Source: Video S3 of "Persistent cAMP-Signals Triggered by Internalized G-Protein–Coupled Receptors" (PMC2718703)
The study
The authors use thyroid follicles and single thyroid cells isolated from mice to examine where in the cell, and for how long, the receptor for thyroid-stimulating hormone (TSH) signals through cAMP. They follow the hormone and its receptor with a fluorescent ligand.

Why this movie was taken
It follows the labelled hormone over time in living cells. Primary mouse thyroid cells were given 3 µg/ml bovine TSH labelled with the red dye Alexafluor594 for 20 min, rapidly washed with fresh medium, then filmed. Single greyscale panel: bright signal is TSH-Alexa594; no other marker is shown. The TIRF microscope was set to a high penetration depth, so it shows cytoplasm near the plasma membrane as well as the membrane itself; these cultured cells are only about 1–2 µm thick. One frame per second, 264 frames (about 4.4 min); playback ten frames per second. No clock or scale bar is visible, and the mouse genotype is not stated for this movie.

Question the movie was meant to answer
What do the structures carrying labelled TSH look like, and how, if at all, do they change over time?

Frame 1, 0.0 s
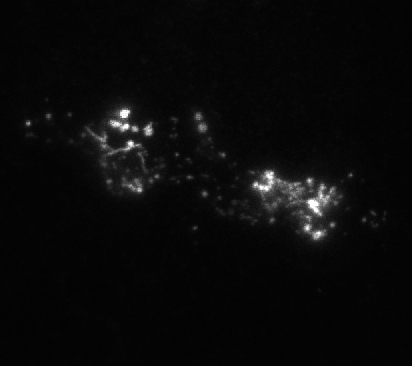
Thyroid cells read pituitary TSH through the TSH receptor, a Gs-coupled receptor that activates adenylyl cyclase to make cAMP, which drives iodide uptake, thyroglobulin processing and hormone release. In many cells, hormone-bound receptors are then taken up by endocytosis into endosomes, which either recycle them or pass cargo to lysosomes. Classically this ends signalling; the study asks whether receptors inside the cell can keep signalling, so where the hormone sits, and for how long, matters.

After 20 minutes of loading and a wash, much of the labelled TSH has probably already been internalised. It is concentrated in discrete compartments rather than spread evenly over a cell surface: scattered small puncta, larger bright bodies, and thin tubules several times longer than a punctum is wide, one with a bright body on it. These shapes fit tubulo-vesicular endosomes. Other work in mouse thyroid cells found TSH first in Rab5 endosomes and then, within 10–30 minutes, largely in perinuclear tubulo-vesicular membranes of the trans-Golgi network (PMC5585343), so some carriers here could belong to that route. They crowd into two groups: one with bright bodies above a looser mesh of tubules and puncta, the other more densely packed, with sparser puncta between and beyond them. These are perhaps two neighbouring cells, though no marker shows nuclei or cell borders.

The label reports hormone, not receptor or cAMP, and this deep TIRF field includes the membrane, so some puncta could be surface clusters and some lines membrane folds. Movement, fusion or tubule remodelling would support internal carriers.

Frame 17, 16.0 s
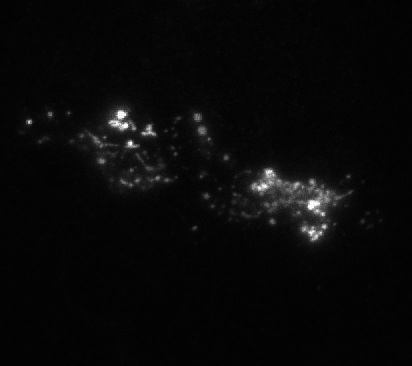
The hormone-carrying membranes are being remodelled within seconds, which favours mobile endosomes over fixed surface clusters or membrane folds. The tubule crossing the bright body thins and parts on one side by 4–5 s. The body keeps a short arm, while the other segment shortens and fades, as expected of fission and retraction, though part of it could have left the illuminated depth. From about 9 s the carrier beside it sends a new thin, straight tubule back toward the bright body, which still stops just short of it at 16 s, so extension and retraction run side by side. A neighbouring compact body puts out a curved projection at about 8 s and becomes three-armed by 11 s. Below it, a slender tubule bends into an L, and another reaches toward the second group around 3–8 s before shortening or moving away. The second group also bears a thin outward tubule.

Motors pulling membrane along microtubules, with a scission machinery cutting it, probably drive this; neither is labelled. Larger round bodies barely move, so the remodelling is local rather than whole-cell drift. TSH remains concentrated in these compartments, but its destination and any cAMP production there remain unseen.

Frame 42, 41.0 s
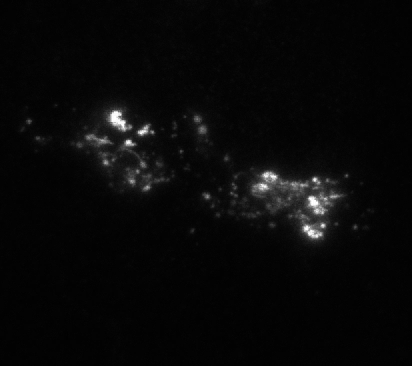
The endosomal network keeps reshaping its tubules, and now its large bodies rearrange too. The L-shaped tubule loses its foot by about 24 s, then from 28 s bows into a smooth arc, reaching up beside the bright body with the short arm, with a punctum at its lower end by 37 s. A bowed, persistent shape suggests a flexible membrane tube held or pulled at its ends, probably along a curved microtubule; whether it joins the short-armed body is unresolved. Two short parallel tubules visible at 20 s are gone or reshaped by 28 s.

The brightest round body and the irregular one below it look separate until about 37 s, then form one continuous curved mass at 41 s. That could be docking or homotypic fusion, but overlap within the optical depth would look the same. The three-armed body becomes compact and slanted, while the second group's outward tubule persists and swings. The two isolated round bodies remain nearly stationary, perhaps a less mobile or later compartment. TSH stays in discrete carriers throughout, with no obvious shift into a diffuse pool.

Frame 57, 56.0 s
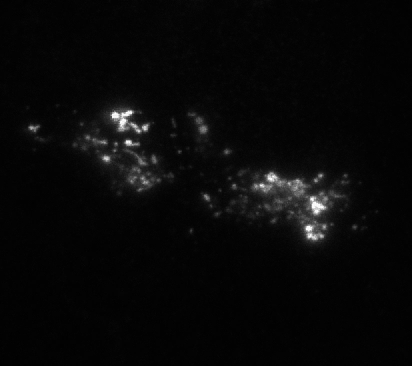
The large TSH-laden bodies now send out tubules themselves, so they are active endosomal membrane rather than inert stores. The brightest mass pushes out a stubby arm at 44 s, which lengthens by 48–51 s into a thick tubule with a faint, thinner tip. The mass opens into a branched form whose two parts stay joined by a narrow neck. Staying joined through this reshaping favours real attachment over the chance overlap I allowed at 41 s, though fusion is still unproven. The slanted neighbour spreads into a V by 48–51 s, and one limb nearly touches the mass by 56 s.

At the cell's outlying edge, a dim elongated carrier moves up to a punctum at 51 s, and by 54–56 s they form one brighter, tailed body: a likely docking or fusion. The bowed tubule keeps its lower punctum but shortens at its far end.

Motor pulling probably drives the extensions. TSH stays confined to these carriers, so they exchange or rearrange cargo without visibly dispersing it.

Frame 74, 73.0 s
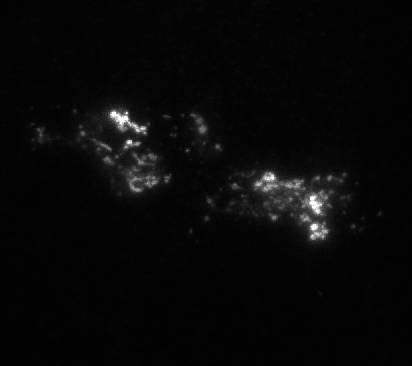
The endosomal network mostly consolidates its large bodies while a peripheral carrier comes apart. The brightest mass folds its extended arm inward, forming a V by 62–64 s and a compact wedge by 67–70 s, so that extension was reversible. By 73 s it lies in one continuous slanted chain with its neighbour, through docking, fusion or simple overlap.

At the cell's outlying edge, the tailed body resolves into a punctum and a short rod at 58–62 s, closes up again by 66 s, then dims abruptly and by 70–73 s is a small branched body with faint puncta around it. The joining I called likely fusion therefore looks more like docking; the dimming could be a move out of the brightest illumination. In the meshwork, the bowed tubule becomes an angular, branched form, and a hooked, nearly closed loop appears below it by 70–73 s, either a curled tubule or a vacuole outlined by its membrane.

In the second group, two puncta merge into a short rod at 59–62 s, then resolve into separate puncta by 64–67 s. Such brief contacts fit transient interactions, probably motor-driven. TSH remains in discrete compartments, with no obvious diffuse pool.

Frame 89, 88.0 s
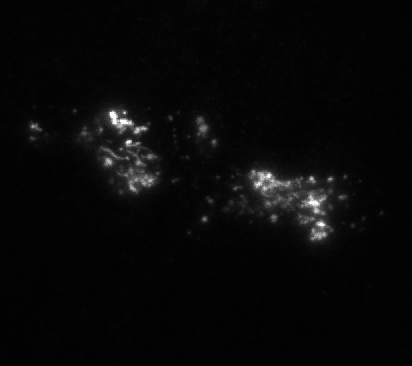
The TSH-carrying endosomes keep making and breaking contacts, and the chain seen at 73 s proves temporary. It narrows and begins to divide from about 78–80 s, and by 88 s the slanted neighbour is separate, which favours reversible docking or overlap over lasting fusion. At the outlying edge, the small branched body closes up with a neighbouring punctum and brightens by 84–88 s, so carriers there can cluster again after coming apart.

In the meshwork, the hooked loop loses its outline by 86–88 s, more like a curled tubule than a stable vacuole. Nearby, a short tubule lengthens into a wavy one reaching inward, among several new thin strands, probably pulled by motors along microtubules.

The second group's large bodies also reshape: a domed body and its flanking puncta become a lobed, ring-like cluster by 88 s. A small punctum approaches one isolated round body between 76 and 83 s and seems to dock, so these slow bodies may still receive cargo. TSH remains in discrete compartments.

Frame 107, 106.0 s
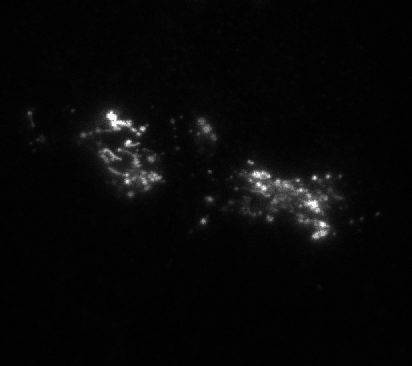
TSH-carrying endosomes are sending out longer tubules, and one carrier makes a clear transport run. A lone punctum between the two groups drifts slowly until 94 s, travels toward the second group until about 100 s, then stops. This run and pause suggests a motor moving along a microtubule rather than free diffusion. A second, larger lone carrier closes on the lower isolated round body and rests against it from about 98–100 s, so that slow body gains a neighbour.

From about 97 s, a thin tubule spans from the brightest mass to the puncta on its outer side and lasts to 106 s, perhaps joining them or only passing beneath them. The slanted neighbour meets the mass again at 97–100 s, then becomes beaded at its end, another sign of repeated, reversible contact. In the meshwork, the wavy tubule folds into a narrow hairpin while a second arcs below it. At the outlying edge, the branched body draws out into a thin strand with a punctum at each end, possibly membrane under tension.

In the second group, the ring-like cluster puts out a short projection at 92 s that is a separate rod by 94 s and stays apart to 106 s, a likely fission. The cluster itself opens into two bodies, and the body at the bottom of the group compacts into a hook. TSH remains in discrete carriers.

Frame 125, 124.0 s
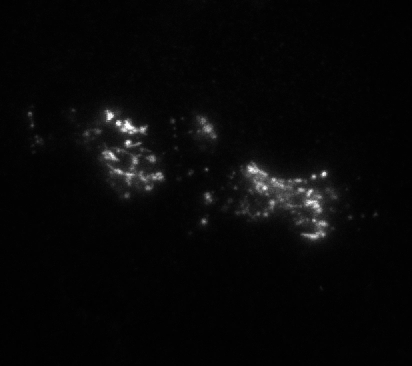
The TSH-carrying endosomes repartition: the brightest mass divides while its inner part joins a neighbour. Its round outer body pulls away from about 115 s and stands clearly apart by 124 s, whereas the remaining part meets the slanted neighbour in one thick, lumpy chain. Separation after a long connection suggests fission, though a thin or dim bridge could persist. The tubule toward the outer puncta fades from 112 s and leaves only separate spots, so it was transient, broken or moved out of the illuminated depth.

In the meshwork, the hairpin collapses into a straight rod by 112–115 s, while the arc below it straightens into a longer tubule reaching inward, probably aligned along a microtubule. In the second group, the rod that had left the large cluster rejoins it by about 120 s, after some 25 s apart, so even a likely fission product can return. The bottom hook ends as a flat tubule pointing back toward the first group. A lone round body beside the second group becomes two-lobed, possibly a docked carrier or the start of division. TSH remains concentrated in these compartments.

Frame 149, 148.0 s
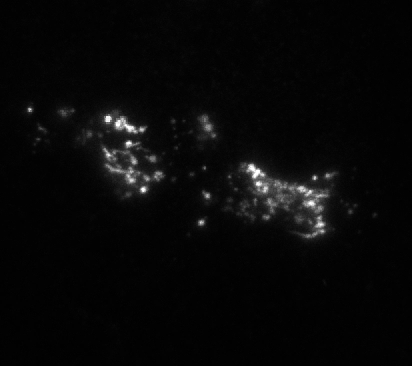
The TSH-carrying endosomes keep switching between tubular and rounded forms while their hormone stays enclosed. In the meshwork, a wedge-shaped body draws out into a tubule toward the cell edge by 144–148 s, and the thin arc beside it lines up with a short body into a nearly closed loop. This could be joining or overlap. A bright round body appears at the meshwork's lower margin between 140 and 144 s, too quickly for fresh uptake to be likely. Probably local carriers coalesced there, or one moved into stronger illumination.

The outer bright body remains distinct, supporting the earlier separation, while the neighbouring chain bears a thin tail from about 128 to 136 s and then draws it in. At the outlying edge, the stretched strand thins and parts by about 136–138 s into a compact bright punctum and a short rod, which then stay apart: a likely fission of a tubule under tension.

In the second group, the bottom tubule bends and lengthens into a fine curved tip, and a peripheral punctum grows an outward tail by 144–148 s. The two-lobed lone body beside this group rounds up by about 128 s, then shows a small lobe on another side from about 140 s, so it docks or buds repeatedly without visibly dividing.

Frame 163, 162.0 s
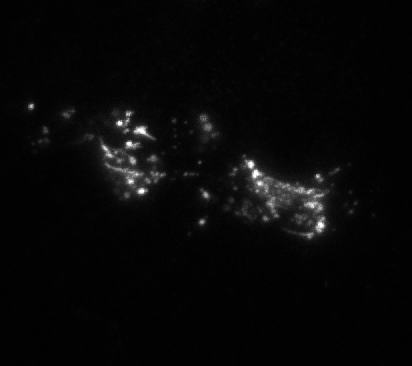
The TSH-carrying endosomes fragment again: the long chain pulls apart, and its main mass sets off as a tubule-bearing carrier. From about 150 s the chain raises a side arm. By 160 s the mass has moved inward, away from that arm and a bright punctum, and has drawn out a tapered tip on its leading side. That suggests motor pulling followed by separation, with the membrane stretched under tension. The outer bright body dims in place from 153 s and is nearly gone by 160 s, probably leaving the illuminated depth, since nothing is seen carrying it off.

In the meshwork, the nearly closed loop breaks up into separate bodies by 155–157 s, so it was a brief alignment rather than a stable compartment. Between the groups, several puncta line up in a short row by 160–162 s, perhaps along one microtubule or as a beaded tubule.

In the second group, the peripheral punctum's tail becomes a separate rod farther outward by 162 s, consistent with fission. The long bottom tubule persists.

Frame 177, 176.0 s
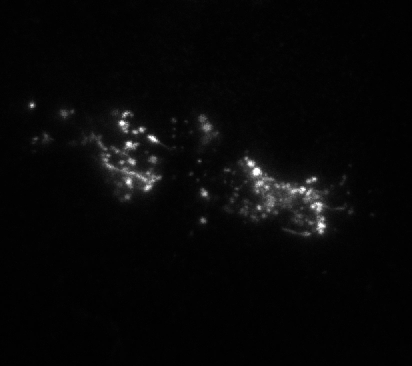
The TSH-carrying endosome that set off inward now leaves membrane behind it as it travels. Its broad rear narrows into a spindle by 167–169 s, and from 171 s a punctum stands apart from its trailing end. By 176 s two puncta lie behind a compact body with a fine leading tip. This suggests a motor pulling the tip while the rear is stretched. In other cells, such pulling along the membrane is thought to help cut small carriers from larger compartments (PMC4021352), but here a bridge too thin to see could still link the parts.

In the meshwork, the long tubule extends inward while the bright round body at the lower margin shifts toward its end; they meet in a forked tip by about 171–176 s, through docking or overlap. The row of puncta between the groups tilts as a unit at about 164–165 s, favouring a beaded tubule, then breaks up by 167–169 s.

In the second group, the detached rod stays whole and swings from a slanted to a steep position between 170 and 174 s, dimming only briefly, so it is a free, turning carrier. A body near the outer margin extends a thin tubule outward from about 169–171 s, almost reaching a peripheral punctum. The long bottom tubule comes away from the large body beside it at about 168–171 s.

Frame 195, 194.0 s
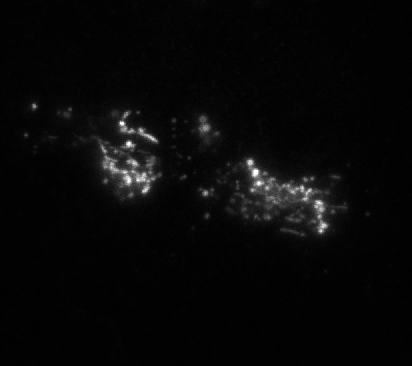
The travelling TSH-carrying endosome stops advancing and reconnects with, or aligns beside, the membrane behind it. Its fine leading tip persists until 182 s, then is gone by 185 s as the body becomes a thick tubule reaching back to the trailing puncta. This shape holds to 194 s, probably after the pulling force was lost and tension redistributed. Either a thin bridge had persisted across the gap at 176 s, or the parts have docked again.

The bright punctum left behind gives a cleaner separation. The arm beside it stretches sideways from 177 s with a small punctum at its tip; the punctum is free by about 181 s and stays apart to 194 s while the arm swings back. Stretching, parting and recoil together are what fission of a tubule under tension would produce.

In the meshwork, the long inward tubule breaks into bright clumps by 182–185 s while slender strands beside it lengthen, then the carriers crowd together by 194 s. The lone round body beside the second group acquires a small satellite from about 181 s and is flanked by puncta by 194 s, through docking or budding.

In the second group, the bottom tubule stands apart from the large body, and the free peripheral rod turns sideways by 193–194 s. TSH remains in discrete carriers, so remodelling redistributes it without visible release.

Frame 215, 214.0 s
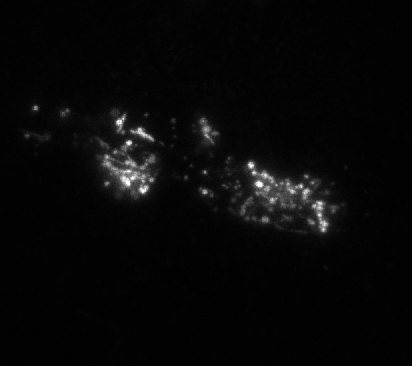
The TSH-carrying endosome that stayed linked to its trailing membrane now parts from it. The neck thins and a gap opens by about 204 s, then holds at much the same width through 214 s, with the thick tubule on one side and the bright punctum and its arms on the other. This could be fission, though a dim bridge could remain. The small punctum freed earlier is still separate and begins to move away by 214 s, which supports a true division there.

One of the two isolated round bodies grows a thin, straight tubule from about 204 s that is still present at 214 s. These slow bodies are therefore not simply endpoints for cargo: they can also extend membrane, probably drawn out by a motor and perhaps for sorting or recycling.

In the second group, the bottom tubule bows, thins and reaches toward a neighbouring round body, as if stretched. Meshwork carriers align into roughly parallel strands around 201–207 s, then clump again by 214 s. Between the groups, a punctum appears to jump toward the second group after 211 s. TSH remains enclosed, with no visible diffuse pool.

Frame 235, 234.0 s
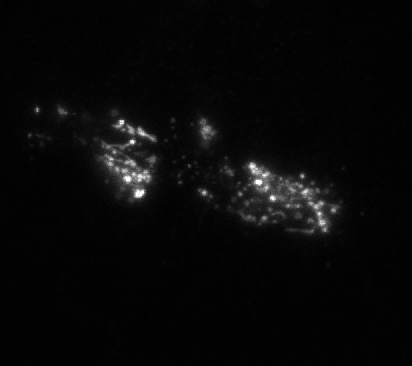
The TSH-carrying endosomes again undo a separation. A bead at the end of the thick tubule comes to lie in the gap from about 222 s, the bright punctum's arm reshapes toward it, and by 231–234 s beaded membrane nearly fills the space that opened at 204 s. This could be renewed docking, overlap, or a dim bridge that never broke. The small punctum freed at about 181 s instead moves clear of its parent, so some separations do last.

The isolated body's straight tubule is still visible at about 230 s but lost by 234 s, leaving a rounder cluster, as if it retracted or left the illuminated depth. In the meshwork, a thin tubule runs from the cell edge to the persistent bright body at the top by 222 s and is still there at 234 s. This is the body whose tubule parted in the first seconds, so it has regained one. The body at the lower margin elongates, then rounds up.

In the second group, the bottom tubule slides steadily outward from about 222 s, having lost its faint inner end, and brightens until its tip bends up near the large outer body. Sliding along its own axis suggests motor transport along a microtubule, with stretched membrane relaxing. TSH stays in discrete carriers.

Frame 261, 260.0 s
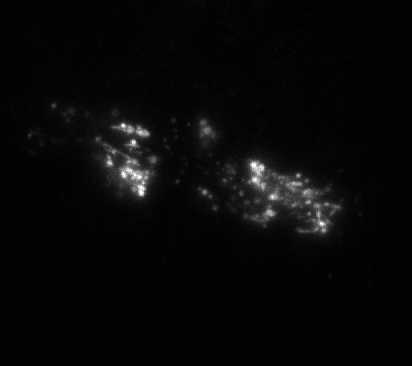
The TSH-carrying endosomes end the movie still remodelling, with several extended tubules now drawn in. The thick tubule keeps its tapered tip until about 249 s, then shortens to a blunt body by 252–256 s, nearly touching its beaded partner; whether they are joined stays unresolved. In the meshwork, the tubule between the cell edge and the persistent bright body parts by 246–248 s, leaving the body a short stub, through breakage or loss of focus. A straight tubule becomes clear from about 248 s, reaching inward from the edge. Bright bodies crowd into one mass at the lower margin. From about 252 s both groups soften together, so dimming or merging after that may be a small loss of focus.

At the outlying edge, a punctum moves inward between 249 and 260 s, probably motor-driven, as the body ahead of it loosens into fainter parts.

In the second group, carriers gather into a branched cluster by 247 s. The bottom tubule's outer end reaches the outer body and stops, while its inner end keeps drawing in until about 249 s, leaving it about a third shorter. Minutes after the wash, TSH remains in dynamic tubulo-vesicular compartments. They could host persistent signalling, but this movie shows only hormone, not cAMP.

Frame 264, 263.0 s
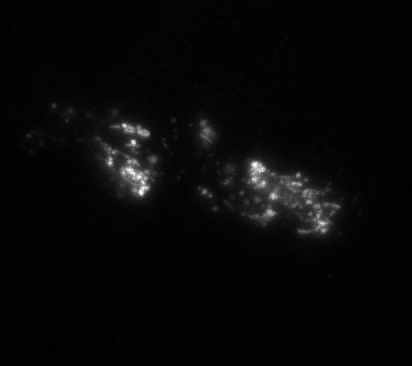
The TSH-carrying endosomes change only modestly in these last three seconds. Both groups blur together as focus slips, so fading here says little about the membranes. In the meshwork, the straight tubule reaching inward from the edge dims and becomes discontinuous by 262–263 s, and the punctum at its outer end fades; breakage or retraction cannot be told from the loss of focus. At the lower margin, the crowded mass spreads from a narrow tip into a broader, lobed one, a change of shape that blur alone does not easily give. In the second group, the two bright bodies at the inner end keep their spacing while dimmer membrane partly fills the space between them.

The blunt body and its beaded partner still show a narrow gap, and the second group's bottom tubule persists, so some shapes outlast the rapid remodelling around them. To the end, the hormone stays in discrete, changing tubules and vesicles with no obvious diffuse pool. Whether receptor remains bound and signalling there needs receptor and cAMP measurements.

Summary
Thyroid cells bind TSH at a Gs-coupled receptor that raises cAMP, and hormone-bound receptors can be internalised. After 20 min of loading, the labelled TSH already sits in puncta, larger bodies and tubules (0 s), most likely endosomes and perhaps membranes on their way to the trans-Golgi network. These gather in two groups, perhaps two cells, that hold their places while the carriers within them rearrange. Tubules extend, bend and shorten within seconds, probably pulled by motors along microtubules, though neither is labelled. Large bodies join and part: a chain forms by 73 s and divides by 88 s; another forms by 124 s and breaks up at 150–162 s. Its main mass moves inward, becomes a thick tubule by 194 s, and is a blunt body by 256 s. A lone punctum makes a directed run at 94–100 s. Some pieces part and stay apart: an edge punctum from about 136 s, and a small punctum freed at about 181 s that then moves off. The second group's bottom tubule persists from about 124 s to the end, sliding outward from about 222 s. TSH stays in discrete carriers, with no obvious diffuse pool.

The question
The structures carrying TSH are small puncta, larger round or lobed bodies, and thin tubules, some branched or beaded. They change continually by extending, shortening, moving, joining and separating. The 0, 73, 148, 194 and 263 s frames show this turnover of shape; compare the bright upper chain at 73 s with the thick tubule at 194 s. Images 10 s apart correlate at only about 0.65 here and 0.7 in the study's untreated control (Video S8), but at 0.96–0.97 in cells whose endocytosis was blocked with sucrose or dynasore (Videos S7 and S9). There TSH lies largely in static spots and lines, so the movement here fits internalised carriers. The movie answers the question clearly for appearance and motion, but only partly for mechanism: most joinings and separations cannot be told from docking, overlap or movement in depth, although the lasting separations are likely fissions. Without markers, endosomal identity is inferred from shape and behaviour. Receptor binding and cAMP production are not shown. Focus softens slightly in the last 10 s.

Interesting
1. Contacts between large bodies are repeatedly reversible (73–88 s, 204–234 s), and a rod that left the second group at 92–94 s rejoins it by about 120 s. Brief contact could allow limited cargo exchange; kiss-and-run transfer is described at sorting endosomes (PMC9359993). Moderately sure of the contacts, unsure of exchange. Test with two colours of TSH loaded sequentially, or photoactivation of one body, with faster three-dimensional imaging.

2. The two isolated round bodies shift by only about one body width in 263 s, yet gain a docked punctum (76–83 s) and a larger neighbour (about 100 s), and one bears a tubule at about 204–230 s. They may be later or tethered compartments that still sort cargo. Sure of the low mobility, unsure of identity. Test with Rab5, Rab11, Rab7 and LAMP1 markers, and nocodazole.

3. In the first group, signal in the upper bodies falls by about 40% while signal in the meshwork below roughly doubles. The gain is about twice the loss, although the brightest upper bodies are clipped early, so transfer from the upper bodies may not be the whole source; some hormone may have arrived from elsewhere or moved closer in depth. It could be delivery toward the trans-Golgi network, where other work in mouse thyroid cells finds about 60% of internalised TSH by 30 min, with Gs activation on retromer-coated membranes there rather than on Rab5 or Rab11 endosomes (PMC5585343). Low confidence in the cause. Test with nuclear, retromer and Golgi markers, volumetric intensity measurements and dynein inhibition.

